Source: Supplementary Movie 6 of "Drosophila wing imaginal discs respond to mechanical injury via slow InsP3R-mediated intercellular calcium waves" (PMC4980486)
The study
The authors image calcium in larval wing discs, both dissected and kept in culture (ex vivo) and inside the larva, and knock down candidate genes to learn how calcium signals arise and whether they pass between cells.

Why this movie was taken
It tests the role of Innexin2 (Inx2), a key gap junction component. It shows one cultured disc in which Inx2 is knocked down by RNAi; which of the two RNAi lines used is not stated for the movie. The nubbin-Gal4 driver expresses the calcium sensor GCaMP6s and the RNAi in the wing pouch. Single panel, greyscale: brighter means higher calcium. The disc lies apical side down and was imaged by spinning-disc confocal microscopy at 21 °C; each frame is a maximum-intensity projection of a z-stack. One stack every 10 s; the printed clock runs from 0 to 1790 s. Scale bar 100 µm.

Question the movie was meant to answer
What does calcium activity look like, in space and over time, in a cultured wing pouch with reduced Inx2?

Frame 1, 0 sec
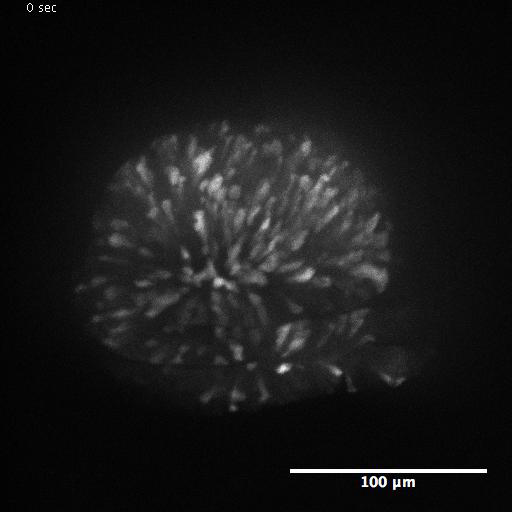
The wing pouch is a domed sheet of tall, thin, tightly packed columnar cells that will form the wing blade. Each cell keeps cytosolic calcium low by pumping it into the endoplasmic reticulum and out across the plasma membrane. In many epithelia, IP3 opens IP3 receptors to release the stored calcium, and gap junctions let IP3 or calcium pass to neighbours, so one cell's rise can recruit others. In cultured wing discs, such coupling can carry calcium waves across the pouch. Here, nubbin-Gal4 drives both GCaMP6s and Inx2 RNAi in the pouch, testing what activity remains when coupling is reduced.

At this moment, calcium is high in many scattered cells while cells between them stay dim, giving a salt-and-pepper mosaic with no continuous front. The bright profiles are elongated and radiate from the pouch centre, probably because columnar cells tilt around the dome and are projected along their length. This patchwork fits cells controlling calcium independently, but a few bright profiles touch, which could reflect residual coupling, coincidence or overlap in the projection. One frame cannot separate brief spikes from sustained elevation or uneven sensor expression; whether individual cells change, and whether neighbours follow, will decide that.

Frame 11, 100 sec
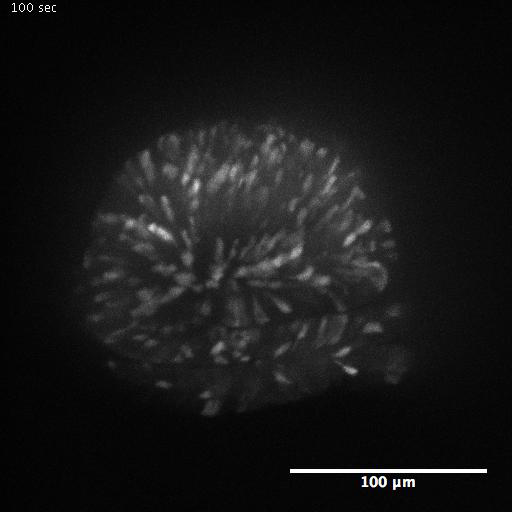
Individual pouch cells are raising and clearing calcium on a scale of tens of seconds, so uneven sensor expression alone cannot explain the mosaic. Cells at the pouch centre stay bright for about 30 s and are dim by 50 s. A small group to one side lights up by 20-30 s, and bright signal persists there through 100 s. Another cluster on the opposite side of the centre peaks around 80 s. The differing durations probably reflect each cell's own balance between IP3-driven store release and the SERCA and plasma-membrane pumps that clear calcium.

No front crosses the pouch, as expected if Inx2 loss limits the spread of IP3 or calcium. Still, adjacent cells sometimes brighten together, and by 100 s a patch beyond the centre has dimmed almost as a block. Residual coupling, a shared stimulus or chance could each produce this, since knockdown may be incomplete; projection overlap also makes single-cell boundaries uncertain.

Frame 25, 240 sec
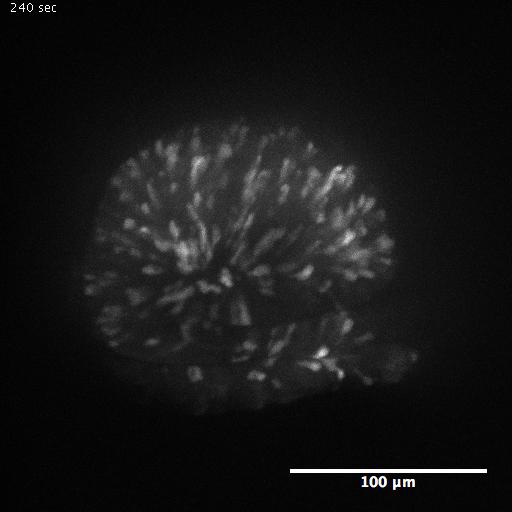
Pouch cells keep cycling calcium in a local, largely unsynchronised way. The patch that had dimmed beyond the centre is repopulated by 120-150 s by scattered bright cells with dim ones between them, without an obvious front moving in. Cells at the very centre go dark by 150-170 s, then a few relight at 190 s, and a wedge of cells beside it, visible at 100 s, fades and peaks again around 220 s. That return fits stores that refill through SERCA and release again, though different cells could be firing in the same place.

Cells differ in timing: one profile beside the centre stays bright from about 120 to 240 s, while the brightest cells, beyond the fold, flare by 120 s and subside by 190-220 s. In other late discs, transverse folds span the future hinge (PMC3669132), so the cells past the fold here are probably hinge rather than blade cells, firing in the same scattered way. Cells on one flank rise together from about 150 s and stay high, yet the patch remains mottled and does not sweep on. Shared stimulation or weak residual coupling could explain such grouping.

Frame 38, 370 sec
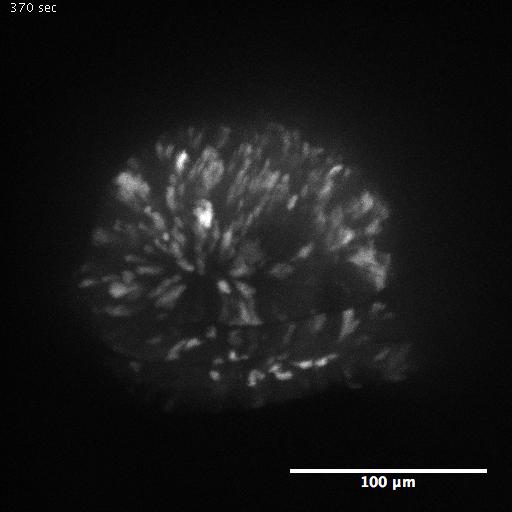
Pouch cells still fire locally, but activity is regrouping into small clusters and a silent sector. Between the centre and the active flank, cells that were scattered bright at 240-260 s fade from about 280-300 s, leaving a largely dark area by 350-370 s, while cells on that flank stay high. So many neighbours return to low calcium over roughly a minute without being re-excited by the active cells beside them. Low IP3, refilling stores or receptor inactivation could each hold them quiet.

Elsewhere, a spot between the centre and the pouch edge appears by 300 s, enlarges by 350 s and becomes an intense patch, probably a few cells wide, at 370 s. Compact patches also build at the pouch edge and on the active flank. Beyond the fold, several cells light within about 10-20 s around 330-340 s and form a broken row that lasts to 370 s, with no readable direction. The slow, confined growth of the patch is the best hint so far of short-range spread through residual junctions, though a shared stimulus or overlapping cells remain possible. One cell near the edge stays bright from 300 to 370 s without its neighbours matching it.

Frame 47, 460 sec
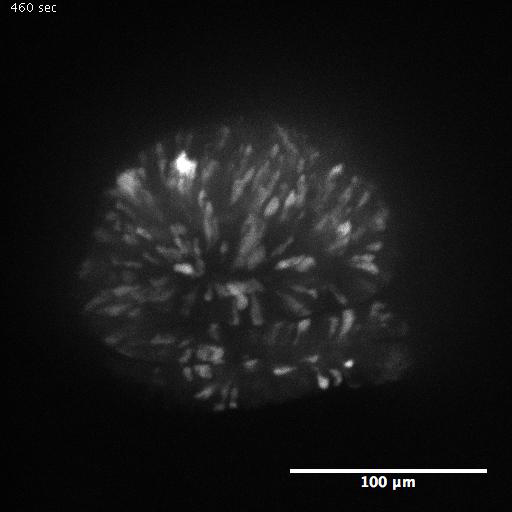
Pouch cells in the silent sector are becoming excitable again, and they do so one by one. A single cell there brightens by 400 s and stays lit, several dim neighbours join around 430-440 s, and by 460 s separate bright cells dot the sector with dark ones between them. No front enters from the active flank, so these cells are probably crossing their own release thresholds as stores refill, IP3 rises or IP3 receptors recover.

The intense patch between the centre and the edge fades from about 400 s without launching a wave, and the flank's compact patch breaks up into separate cells. Near the edge, however, the cell that had seemed isolated gains a bright neighbour by 400 s, and together they form the brightest patch by 460 s. That stepwise growth fits IP3 or calcium leaking through residual junctions over one or two cells, although independent firing or overlap in the projection could look the same. Beyond the fold, one cell flares from 380 to 440 s and is dimmer by 460 s.

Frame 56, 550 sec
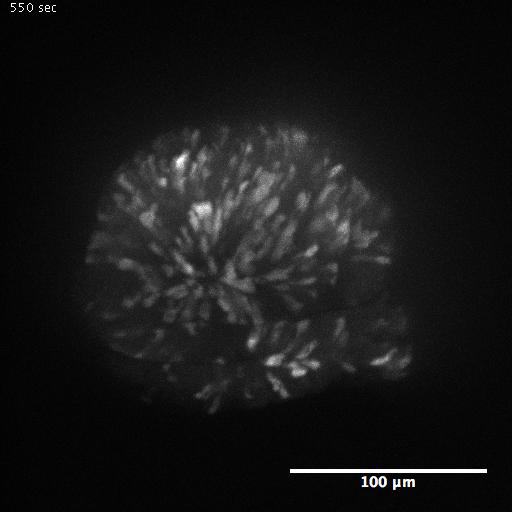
Pouch cells keep firing as separate units, and the long-lived hotspot near the edge shows how poorly a high-calcium cell now recruits its neighbours. Those cells stay intensely bright until about 530-540 s and are only fading at 550 s, yet no ring of activity spreads outward. Reduced Inx2 coupling would explain this, although neighbours with empty stores or inactivated IP3 receptors could also fail to respond. The hotspot's eventual decline suggests that pumping finally outpaces release or entry.

Other groups still form and dissolve locally. Cells just beside the pouch centre add to one another over about 30 s, so that their lit area nearly triples between 460 and 490 s, then dim by 540 s; this could be short-range spread that dies out, or neighbours firing separately. Several cells between centre and edge rise separately by 520 s and merge into a compact patch by 550 s. Beyond the fold, a chain of cells lights at 480-490 s, shrinks to a short bright stretch at 500-520 s, then gives way to a cluster. Weak residual coupling or a shared stimulus could produce these groups, but none becomes a pouch-wide wave.

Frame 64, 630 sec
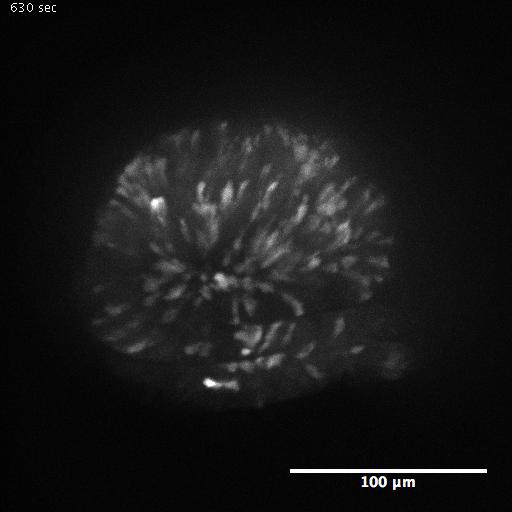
Pouch cells keep handing activity to new places, while spread remains at most a few cells wide. At the pouch centre, a small group brightens by 580 s and extends slightly to one side by 600 s, yet stays compact at 630 s. Near the edge, one cell flares intensely by 590 s and its patch only broadens a little over the next 40 s. Both fit a trickle of IP3 or calcium through residual junctions, or overlapping cells firing separately.

Beside the fold, two separate spots at 600 s become a row of lit cells by 630 s. Like the chain beyond the fold at 480-490 s, this row resembles line-shaped recruitment, but the spots were apart first, so a shared local stimulus could explain it as well as relay. Just beyond, a new cell or pair becomes very bright within about 10-20 s.

Meanwhile the patch between centre and edge breaks into single cells after 580 s, and many cells between centre and fold go quiet, probably because clearance outpaces release.

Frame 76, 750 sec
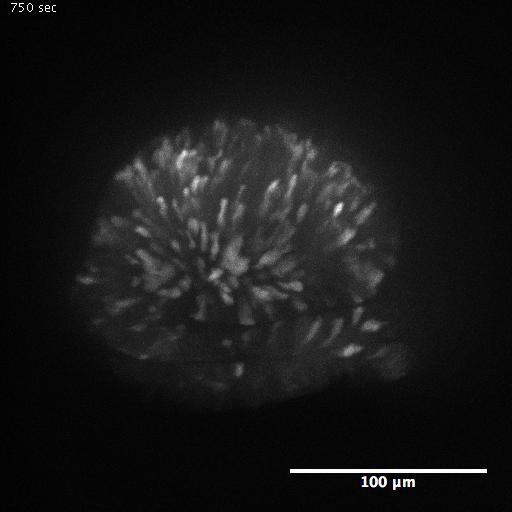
Pouch cells still fire in small, independent groups, and the centre runs through another quiet-and-relight cycle. The bright central group fades by 650-670 s, and the centre and a wedge beside it are largely dark at 690-710 s. Separate narrow cells then light across that wedge by 730-750 s, with dark cells between them. Active clusters flank the wedge, yet no front enters it, so recovery of stores or IP3 receptors within each cell is the likelier trigger.

The most line-like activity now is a broken column of cells from near the centre across the fold to the far edge, clearest at 690 s. Cells at its outer end and by the fold were already lit earlier, so no direction of relay can be read. The column breaks into spots by 710 s and is almost gone by 750 s. A shared local stimulus or weak residual coupling could align it.

The intense pair beyond the fold dims within 20 s, whereas the edge hotspot takes until about 690 s, again showing that cells clear calcium at different rates.

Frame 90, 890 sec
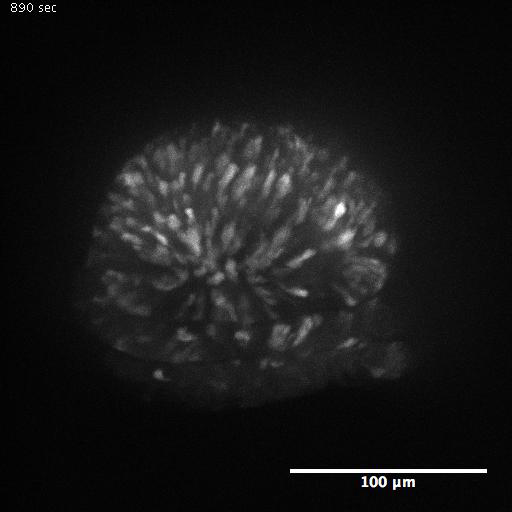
Pouch cells still fire locally, and one group between the centre and the fold gives a hint of short-range spread. There, two tall cells standing apart stay lit from about 740 s, other tall cells beside them light at 800 s, and a block about 25 µm wide is brightest at 820-830 s before fading from 840 s. Such widening fits IP3 or calcium seeping through residual junctions, perhaps because knockdown is incomplete. But cells on both sides join at nearly the same time and a dark gap persists within the block, so a shared stimulus or separate firing explains it at least as well. The block does not travel on.

On the active flank, a cell flares at 750 s, dims by 800-820 s, and the same spot is intense again from 840 to 890 s. That suggests its stores or IP3 receptors recover within about 90 s, unless a neighbour fired instead. Near the edge away from the fold, a cell flares intensely at 760 s and decays over about a minute without a ring of responders. Across the pouch half away from the fold, the bright share rises from roughly a quarter at 800 s to a third by 890 s, with dim cells between the lit ones. Widespread activity therefore need not mean coordinated activity.

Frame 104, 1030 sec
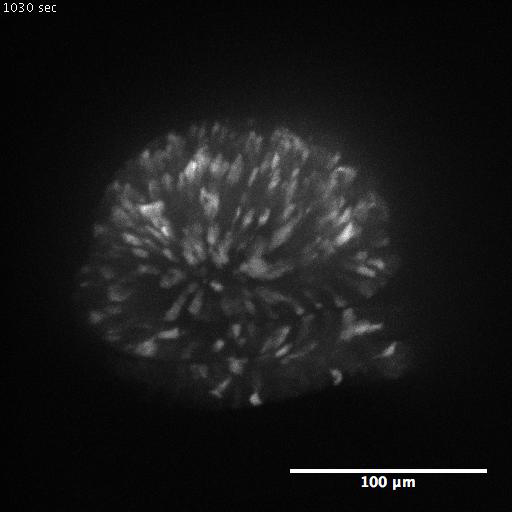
Pouch cells keep cycling calcium individually, and the centre gives the clearest single-cell example. One cell there, probably seen end-on, is already bright by 900 s, stands out as a round spot at 960-980 s, and then clears within 10 s, so the spot is dark from 990 s. The cells around it respond patchily rather than as a ring, as expected if little IP3 or calcium passes between them.

Between the centre and the active flank, a narrow bright profile lengthens from 910 to 1010 s, then fades outward while its inner end stays high. This could be slow relay through residual junctions or several tilted cells firing in line. The flank's intense cell clears by about 960 s while a neighbouring spot remains active.

Near the edge away from the fold, a diffuse group rises by 940-960 s, and one cell within it flares at 980-990 s and is still intense at 1030 s. Around and beyond the fold, separate cells replace one another without a front, and the share that is lit hardly changes, so firing persists even where spread is poor.

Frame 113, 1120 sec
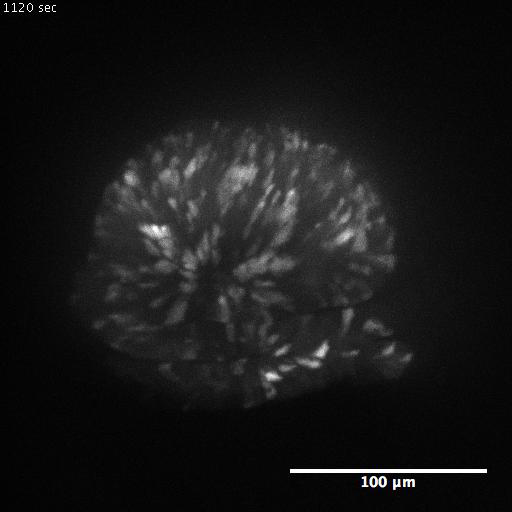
Pouch cells still raise calcium independently, and neighbouring cells differ sharply in how long they hold it. Away from the fold, the narrow cell that flared at 980-990 s stays intense until about 1110 s, roughly two minutes, and falls by 1120 s. Throughout, no ring of responders forms, so even a long rise in one cell fails to recruit the cells around it. A broader group lights nearby at 1120 s, but several cell widths away, so direct relay is hard to argue. A profile on one flank stays high for the whole 90 s, while a spot on the other shrinks and then becomes intense again at 1120 s, probably through renewed store release.

Beyond the fold, a few cells are lit by 1060 s, and a broken row of bright cells stands out by 1090 s and persists to 1120 s. Several join within about 10 s, with no readable direction. A shared local stimulus fits at least as well as residual coupling, and the row does not invade the pouch. At the centre, small end-on profiles relight and are dark again by 1120 s, while cells around them remain active.

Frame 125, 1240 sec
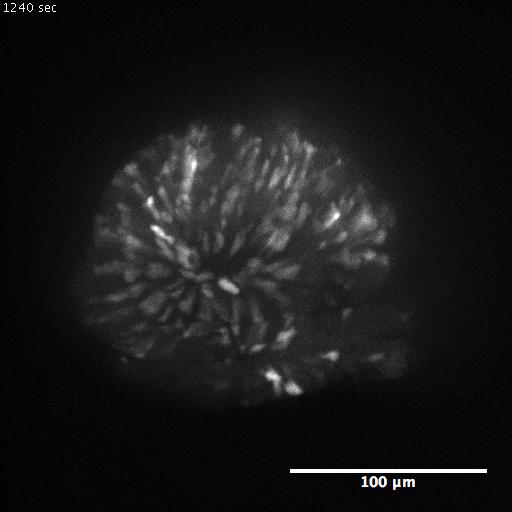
Pouch cells keep firing independently, and a wide patch of high calcium turns out to be several cells side by side. Between the centre and the edge away from the fold, a block bright at 1120-1140 s separates into parallel profiles by 1160 s and fades, with no front leaving it. On the flank, the intense patch peaks near 1140 s and dims by 1170 s. The same small area is intense again by 1190 s and stays high to 1240 s, probably through fresh store release in one narrow cell.

Near the edge, a long radial streak flares at 1210 s and holds to 1240 s; it is about as long as a columnar cell is tall, so it may be one or two tilted cells. At the very centre, a cell lights at 1180-1200 s, and by 1220-1240 s a differently tilted profile just beside it is bright. This could be a local handoff of IP3 or calcium through residual junctions, or chance firing; the surrounding cells show no ring of recruitment.

Beyond the fold, most of the row dims by 1240 s, but one cell stays high throughout and a neighbour is bright only at the end. Meanwhile the pouch between centre and fold fills with separate, moderately lit cells.

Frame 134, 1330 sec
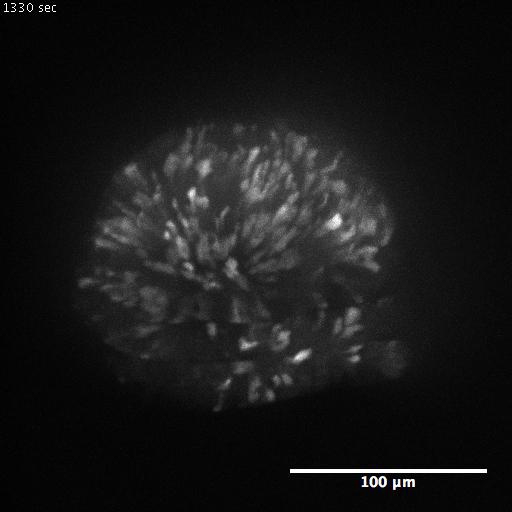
Pouch cells still handle calcium largely independently, with two hints of spread that stop locally. Beside the central cell, a curved streak toward the fold shows its inner part by 1260 s, is continuous through 1270-1300 s, and breaks up by 1320-1330 s. An outward relay of IP3 or calcium through residual junctions is possible. But the streak is only about 30 µm long, roughly the height of a columnar cell, so it may be one or two tilted cells. The central cell itself stays high until about 1300 s.

On the flank away from the fold's active row, a cell intense at 1260 s becomes a small, dimmer group by 1270-1280 s, then fades; nothing travels on. Across the pouch, a cell on the opposite flank flares by 1300 s and holds.

Between centre and fold, many cells fall quiet by 1320-1330 s, probably because pumps outpace release. Beyond the fold, the bright pair gives way to scattered separate cells, so firing persists without a shared front.

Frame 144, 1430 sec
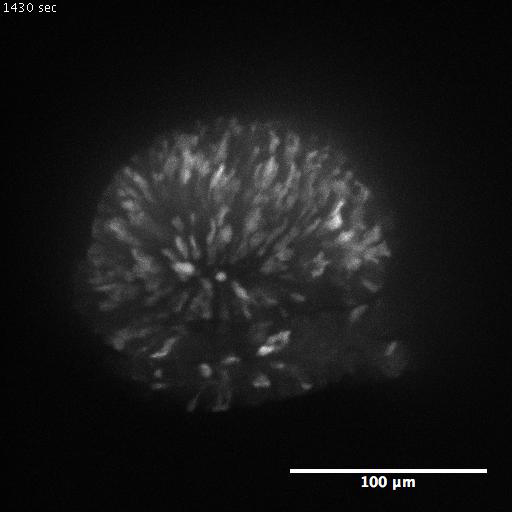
Pouch cells keep cycling calcium on their own schedules, and the sector between centre and fold recovers quickly from its quiet spell. Narrow, separate cells light there from 1350 s and form a radial fan by 1380-1400 s, with dark cells between them and no front entering, so each is probably regaining releasable stores or receptor sensitivity.

At the very centre, the large group fades after 1360 s, leaving small end-on spots at 1380 s. One spot is gone at 1400 s but bright at 1410-1430 s: either one cell firing twice within about 30 s or two close neighbours firing in turn. Just beside it, another cell stays high from about 1350 s, yet no ring of cells responds around either.

On the flank, the cell lit since 1300 s gains an outward extension by 1400 s. Residual one-cell spread could explain this, as could calcium rising along the same tilted cell. Beyond the fold, by contrast, an intense flare at 1350 s has largely subsided by 1380 s.

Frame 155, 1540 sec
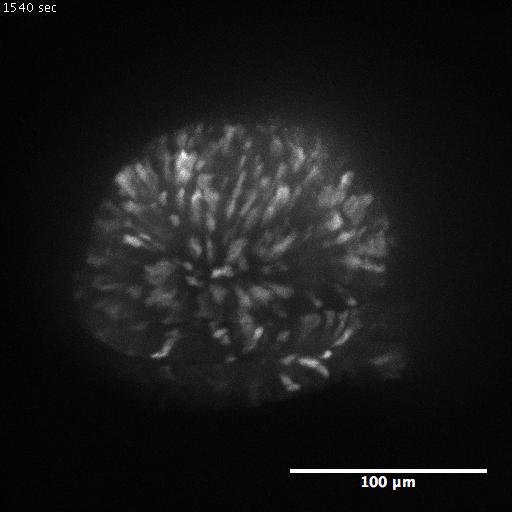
Pouch cells keep cycling calcium locally, and the centre now suggests that a single cell can fire repeatedly. The end-on spot bright at 1430 s is gone at 1450 s and bright again by 1480 s, in the same place. This strengthens the earlier reading of one cell releasing, clearing and recovering within about 50 s, though a close neighbour could still take its turn. A differently shaped pair is lit there at 1540 s.

Between the centre and the edge away from the fold, a broken line of spots appears by 1470 s, a second forms beside it by 1500 s, and an outer patch intensifies by 1520-1540 s. Outward relay is doubtful because that patch was already active at 1430-1450 s.

Along the fold, cells light in a row through 1480 s, and its far end flares within about 10 s at 1460 s and is dark by 1500 s. By 1540 s much of the tissue beyond the fold is quiet, while slender, separate cells rise beside it. A shared local stimulus or weak residual coupling could align them.

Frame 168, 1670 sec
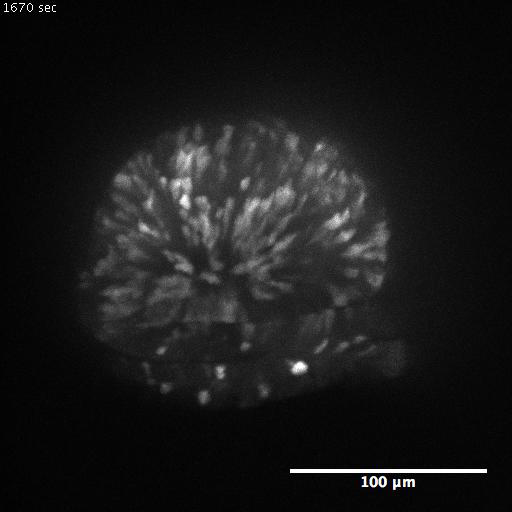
Pouch cells still fire locally, but radial groups between the centre and the edge away from the fold become more sustained. One narrow cell there is bright at 1560-1580 s; by 1630 s another beside it is lit, and the group widens into a fan that lasts to 1670 s. A second group across a dark gap fires at 1550-1570 s, dips around 1600 s and relights by 1630 s. The fan could reflect spread through residual junctions over a few cells, but the second group's earlier firing, the gap and a dim sector toward the edge argue against a pouch-wide relay.

Nearer the edge, a patch high since 1540 s gains intense spots on its centre-facing side by 1670 s. Short inward spread is possible, though one small spot there was already separate at 1650 s.

Beside the centre, a cell flares at 1590-1600 s, peaks around 1630 s and is still raised at 1660-1670 s, again without a ring of responders. Beyond the fold, clustered cells at 1600 s give way to isolated round spots, and one becomes intense within about 10 s at 1670 s, probably by rapid store release, while its neighbours stay dark.

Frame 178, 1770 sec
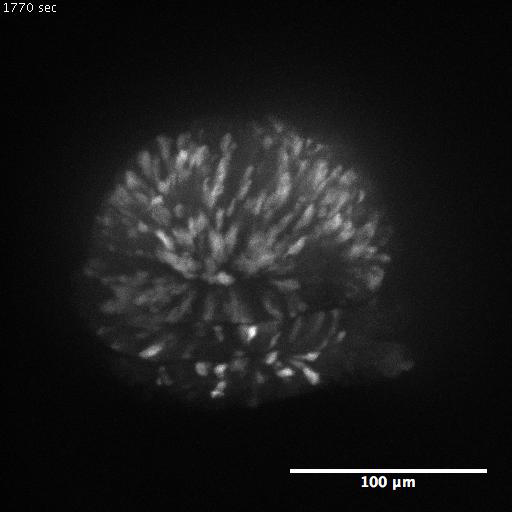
Pouch cells are still firing as local units near the end of the recording, with many cells active at once but no shared front. Beyond the fold, the intense cell stays high until about 1730 s. A second cell lights a short distance away by 1690 s and goes out by 1740 s. Others appear in a broken row at 1700 s, and by 1770 s a different cluster is lit. This could be weak residual coupling or a shared stimulus, but the row shows no clear direction. A cell at the fold jumps to intense between 1760 and 1770 s, probably by rapid store release.

Near the opposite edge, the intense inner spots fade while an outer cell peaks at 1700 s, which weakens the earlier suggestion of inward spread. The fan beside the centre breaks into separate profiles, and an end-on central cell holds high calcium from 1730 s without a ring of responders. A dark sector beside the active flank stays uninvaded, as expected if little IP3 or calcium crosses between cells, though refractory cells would look the same; its resting signal is also among the weakest in the pouch, so it may simply lie deeper.

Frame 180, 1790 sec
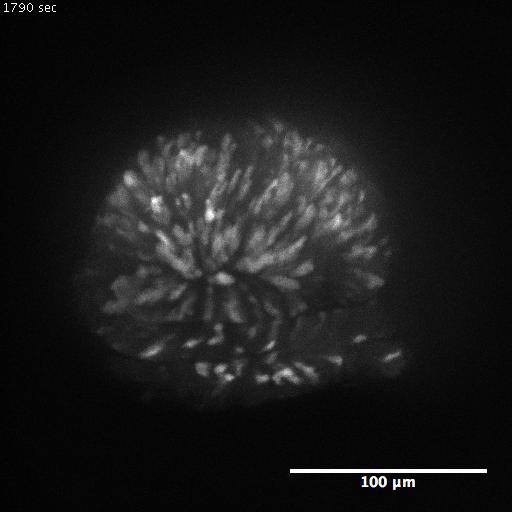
Pouch cells end the recording as they began it, releasing and clearing calcium locally, but more of them are active: the share of tissue at high calcium was about 20% at the start, fell to 12-14% after 4-5 min and is about 26% now. Between the centre and the edge away from the fold, one cell goes from dim to intense by 1780 s and stays high at 1790 s without a ring of responders, which fits rapid store release. The cell at the fold dims by 1780 s and is gone by 1790 s, so its flare lasted only about 20-30 s. Beyond the fold, one isolated cell lights at 1780 s and another at 1790 s, away from the active cluster. On the centre side of the dark sector, a profile brightens beside lit cells by 1790 s, perhaps through residual coupling, but the rest stays dark.

Over 30 minutes, cells kept firing, yet no wave crossed the pouch. On average, when a spot fires, cells 8 µm or more to its side show no following rise. Calcium release therefore persists with reduced Inx2, while coordination is poor, as expected if gap junctions carry the spread. This movie alone, without a control disc, cannot prove that cause.

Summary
Wing pouch cells probably raise calcium mainly by IP3-driven release from the endoplasmic reticulum, then pump it back into stores or out of the cell; in the study's InsP3R-knockdown disc, sampled frames are nearly silent. In other cultured discs, gap junctions let such signals spread (PMC5317010). Here, with Inx2 knocked down, cells fire mostly as separate units. At 0 s, high-calcium cells are mixed with dim ones, and the mosaic keeps changing. A sector near one flank falls quiet by 330-370 s, then relights cell by cell by 460 s. A hotspot near the edge stays high from about 300 to 550 s, gaining at most a few cells and never a ring of neighbours. Some groups widen over about 30 s, as beside the centre at 460-490 s, but stop within a few cells. An end-on spot at the centre fires, clears and fires again between 1430 and 1480 s. The share of tissue at high calcium dips from about 20% to 12-14% in the first 5 min and reaches about 26% by 1790 s, so the capacity to signal is kept throughout.

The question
With reduced Inx2, activity is persistent, local and mostly uncoordinated: single cells or small clusters rise for tens of seconds to minutes, and no wave crosses the pouch. Fluctuations at two points are barely correlated beyond about 12 µm (below 0.05). In the study's separate ex vivo wave disc the correlation is still about 0.7 at 16-24 µm. When a spot fires here, cells 8 µm or more to its side show no average rise afterwards; in the wave disc they do even at 20 µm. So spread beyond a few cells is not detectable, although shorter leakage cannot be excluded because projection overlap blurs cell boundaries. The movie answers the descriptive question clearly for this one disc. It only partly tests Inx2's role: the wave disc is not a matched control and knockdown level is not shown. The study's clone movie supports the link, because large waves stop where inx2 mutant tissue begins while isolated cells flash inside it. Published drug tests agree that coupling matters but differ on what remains: carbenoxolone evoked local spikes in unstimulated discs (PMC8601605), yet stopped oscillations in stimulated ones (PMC5317010).

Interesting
First, one spot near the edge away from the fold keeps returning. It is high at 300-550, 750-840 and 1520-1670 s, with cells within about 10 µm firing at 980-1110 and 1210-1250 s. Its brightest point is high for about 31% of the recording, whereas 99% of the tissue stays below about 8% by the same measure. It could be a cell group with raised phospholipase C, like the initiator cells proposed for coupled discs (PMC8601605), now unable to launch a wave; local damage or stronger sensor expression could also explain it. Confidence is moderate. A second expression marker, a death marker and a phospholipase C reporter would separate these.

Second, the central spot relights within about 50 s (1430-1480 s), and calcium stays high for minutes in some cells, whereas a flare at the fold lasts about 20-30 s (1770-1780 s). Single cells may oscillate through store release and refilling, with very different clearance or entry. A close neighbour could fire instead. Membrane-labelled, single-cell tracking with IP3 receptor or SERCA inhibition, and removal of external calcium, would test this.

Third, many neighbouring cells quieten together over about a minute: the bright share of one sector falls from about 17% at 270 s to 2% at 330 s, then recovers to 24% by 480 s, cell by cell. A shared fall in stimulus, or similar refractory timing, could explain this. Confidence is low, since chance could do it. Repeating the measurement across control and knockdown discs, plus local IP3 uncaging in the quiet sector, would test it.

